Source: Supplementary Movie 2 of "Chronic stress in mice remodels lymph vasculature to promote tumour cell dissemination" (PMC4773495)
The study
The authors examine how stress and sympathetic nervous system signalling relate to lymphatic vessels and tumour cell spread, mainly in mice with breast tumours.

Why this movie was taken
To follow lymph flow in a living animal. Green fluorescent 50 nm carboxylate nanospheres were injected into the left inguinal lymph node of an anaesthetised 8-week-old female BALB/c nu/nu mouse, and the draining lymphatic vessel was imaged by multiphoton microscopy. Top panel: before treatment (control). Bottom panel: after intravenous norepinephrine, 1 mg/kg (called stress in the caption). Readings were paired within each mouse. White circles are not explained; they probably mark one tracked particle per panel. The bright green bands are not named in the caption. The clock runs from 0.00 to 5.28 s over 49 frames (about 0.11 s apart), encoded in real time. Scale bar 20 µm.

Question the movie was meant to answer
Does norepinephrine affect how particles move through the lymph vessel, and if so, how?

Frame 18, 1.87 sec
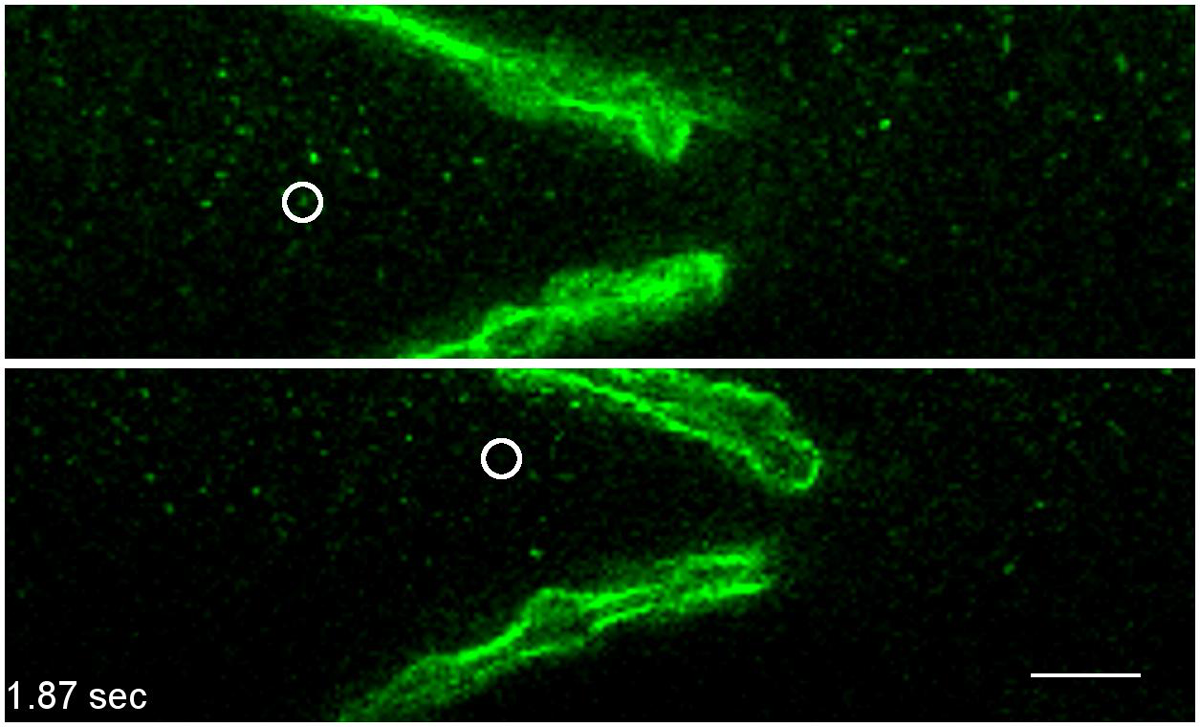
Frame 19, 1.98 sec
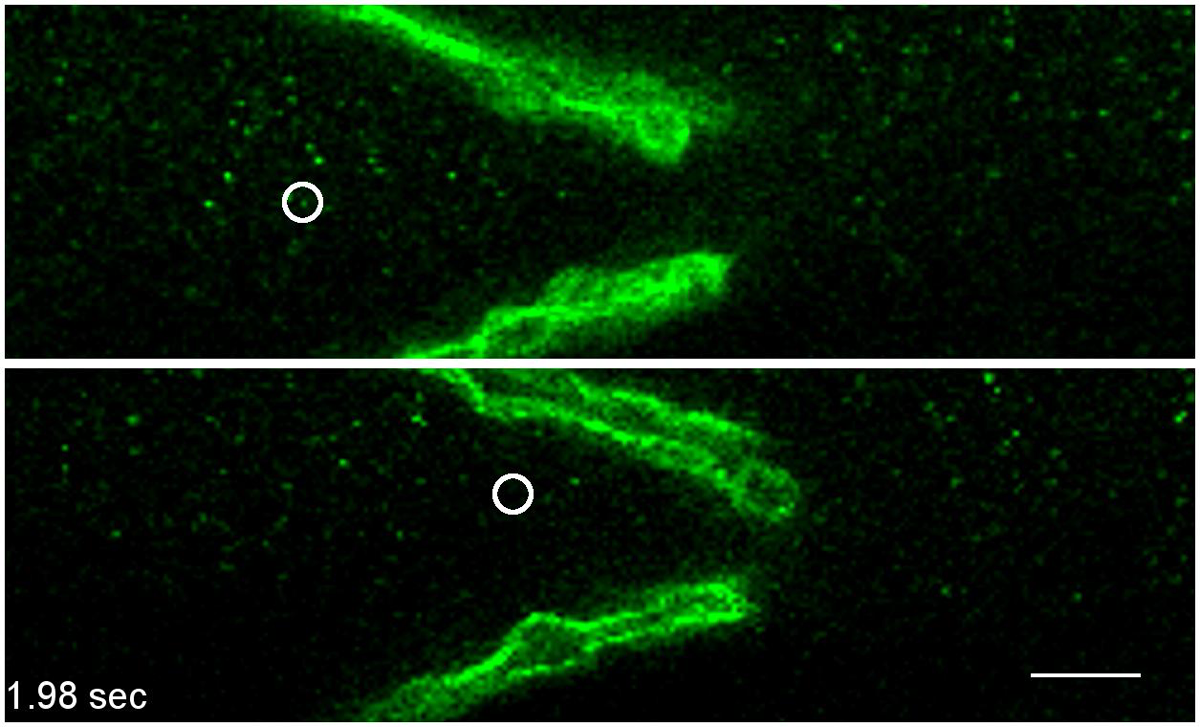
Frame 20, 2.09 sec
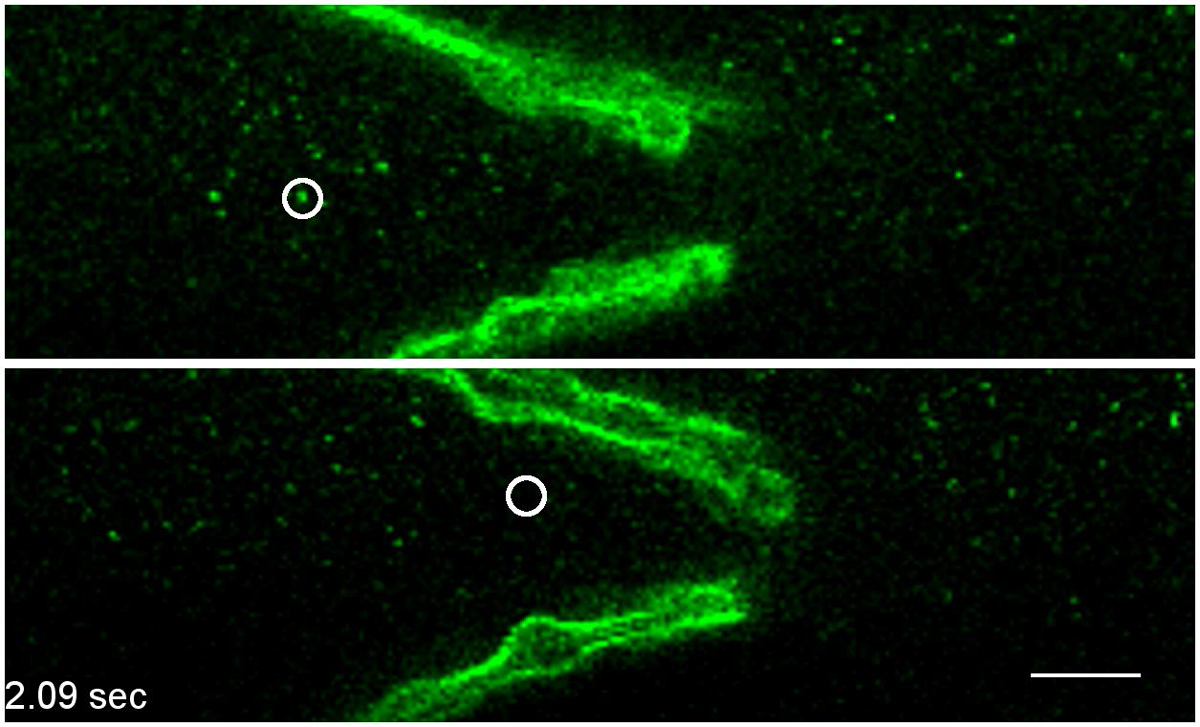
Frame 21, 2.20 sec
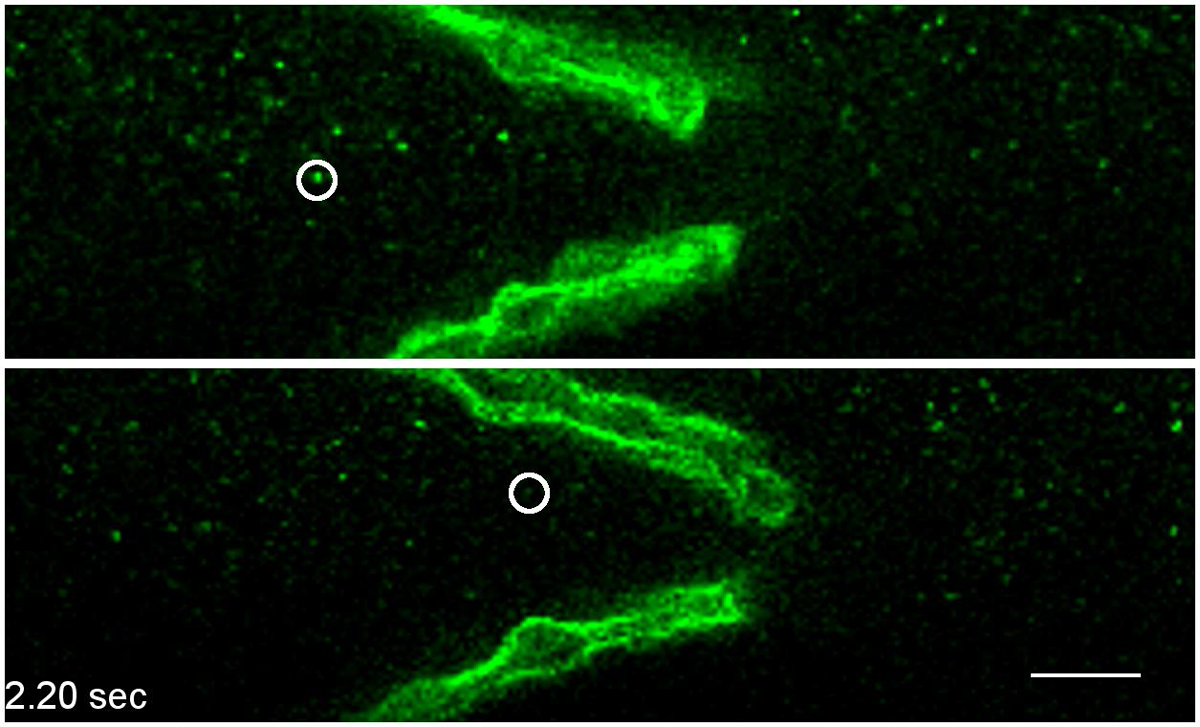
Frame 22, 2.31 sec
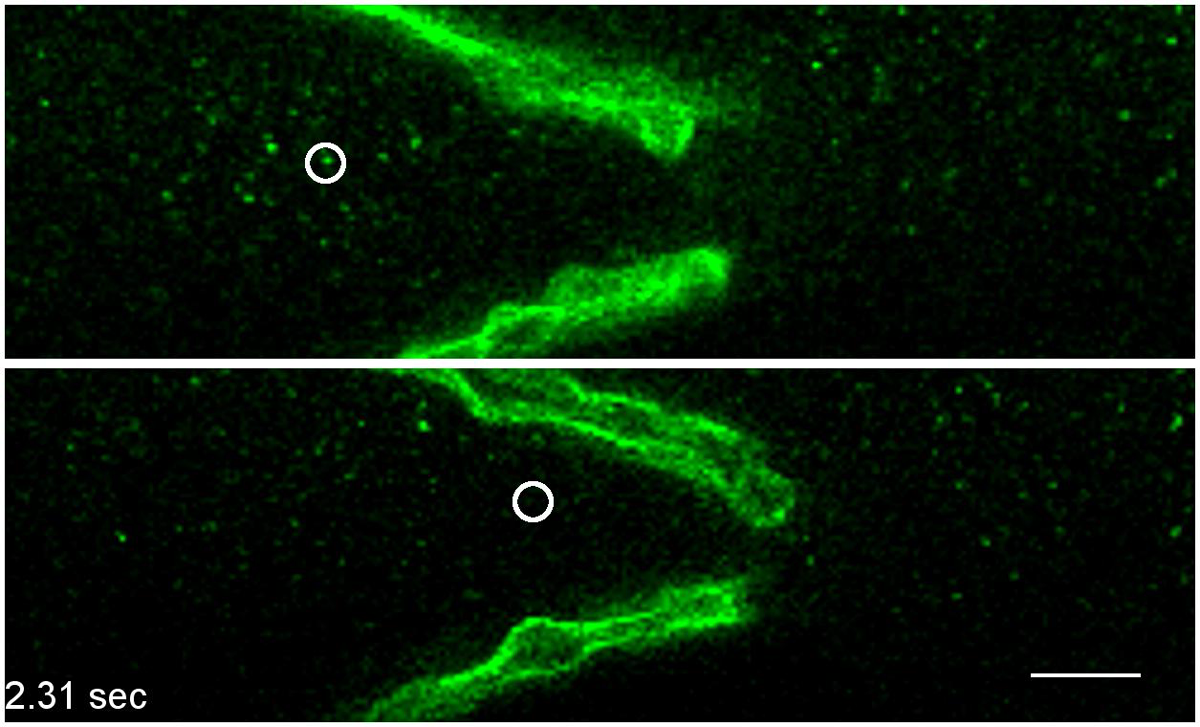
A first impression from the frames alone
The circled tracks do not follow single nanospheres and are biased forward exactly when lymph reverses. Seen: at frames 22 and 41 the control circle moves slightly forward while surrounding particles retreat about 6-16 µm, so it lands on other particles carried back from downstream. From about frame 18 the treated circle mostly holds no discernible nanosphere, yet it advances through recoils in frames 19-20 and does not retreat in frames 36-37 while visible neighbours slip upstream. Inference: the tracker extrapolates forward or relinks to the nearest spot, removing backflow from the tracks. Net transport is then overstated in both conditions, and the circles' 73 versus 39 µm comparison is not a measurement of two particles.

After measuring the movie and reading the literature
Circles skip lymph backflow in a flow movie
In a movie meant to show one drifting bead before and after a stress hormone, the marker circle failed to follow two of five backward steps before treatment, and after treatment it soon surrounded no visible bead, so both circles travel further than the lymph around them seems to.

The movie follows 50 nm beads upstream of a lymph valve, one circled track before and one after norepinephrine. Does each circle stay on one bead?

First, what speaks against a strong claim. The control circle followed 3 of 5 backward steps, so it is not simply blind to reversal. The treated recoil at frame 19 failed both of my tests on its own. No raw data, repeat movie or blinded re-track was available.

Lymph here does not simply glide. The leaflets jerk and return at control frames 3, 21, 40 and treated 18, 35. Between jerks, beads creep forward, and the control circle matches local flow: 6.1 against 5.9 px per frame over 39 steps.

At control frame 22 they part. The field falls back about 66 px (12 µm) while the circle moves on 8.5 px. Of 14 bright spots, 8 find a partner at the backward shift and 2 at the circle's step. A four-spot pattern places the original bead near (250,197), while the circle now holds a bead from about 15 µm downstream. Frame 41 repeats this less securely, 8 of 14 against 3. Single-step correlations for both are near the 95th percentile of unrelated pairs.

In the treated panel the bead fades. A stack along the circle's path shows it in frames 1-14 (59, null p95 16), marginally in 18-34, and not in 35-49; the same test finds a bead in the control circle throughout. The circle still steps forward at frame 20 and does not retreat at 37, when 12 of 14 and 12 of 13 spots match a backward shift.

So the seen part of the first reader's report holds. The cause does not hold as written: the Methods state manual tracking, and Fig. 2f shows control circles retreating. Human relinking, plus guessing after loss, is the simplest account but is inferred.

Field motion minus wall motion gives 38-56 px net in control and 170-220 px after norepinephrine, against 216 and 403 px for the circles. Both circles overstate the surrounding lymph, control more so, and treated still exceeds control. Over one breath each, the field gives 8-12 against 42-58 px. This is one vessel, with weakly resolved treated recoils, so only a lead.

The control circle's 7.4 µm/s exceeds all five baseline values in Supplementary Fig. 2B. I could not explain this, and it is unknown whether these tracks were plotted. Backflow in mouse lymph is known (PMC4932526), and tracking slips are ordinary: a modest caution about one illustrative movie.

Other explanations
1. Automatic forward-extrapolating tracker (first reader). For: treated circle advances while empty. Against: Methods say manual; 3 of 5 control backward steps were followed. 0.1.
2. A faint fast centre-line bead really is in the treated circle. For: stack 18-34 just above null p95; single frames 43-44 above the 90th percentile. Against: frames 35-49 at null mean; circle goes forward while 12 of 14 and 12 of 13 spots go back. 0.12, needs raw data.
3. Recoil is only tissue motion. Against: over 20>22 the wall ends +6 px and beads -50. 0.05.
4. Recoil is a false match in a sparse pattern. For: single-step correlations at 21>22, 40>41 near null p95; 18>19 fails outright. Against: spot test 8 of 14 at both control steps, above p99. 0.1 for frame 22, 0.25 for frame 41.
5. Circles lie on a faster line than the field average, so field sums understate their true path. For: treated circle runs along the axis. Against: control circle and local flow agree in quiet frames. Partly true for treated; not excluded.
6. Circles are only illustrative. Untestable.

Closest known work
Nearest: PMC4932526 (opened, passages). Doppler OCT of mouse lymph; 5 of 37 pulsatile records show transient backflow, and 4 measurements show oscillation with limited net transport. Same: lymph reverses in vivo. Differs: no bead tracks, no test of annotation.
PMC8357335 (opened, passages): micro-PIV in isolated lymphatics, removes the wall before correlation. Same: the remedy. Differs: in vitro.
PMC11837973 (opened, passages): lung lymph flow depends on ventilation. Differs: lung, leukocytes.
PMC4773495 (opened, passages): source.
Left as new: only that this movie's circles part from the beads at counted steps. Six searches found no re-analysis; that is weak evidence of absence.

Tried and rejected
Whole-panel correlation: clear in quiet frames, ambiguous at jerks. Constrained bulk sum gave an impossible +79 px at treated 34>35 and was discarded. Small windows around the treated circle after frame 20 are too empty for flow; the 17>19 window there is contaminated (+140 px). Treated 18>19 failed both tests. Auto-following the original control bead held to frame 36 at (297,177), about 108 px behind the circle, then lost it; auto-following the circle's own bead was lost at frame 25, so neither is proof. Matching Fig. 2f times to movie frames failed. A check printed nothing. My first rough control total (about 60 px) is replaced by 38-56 px.

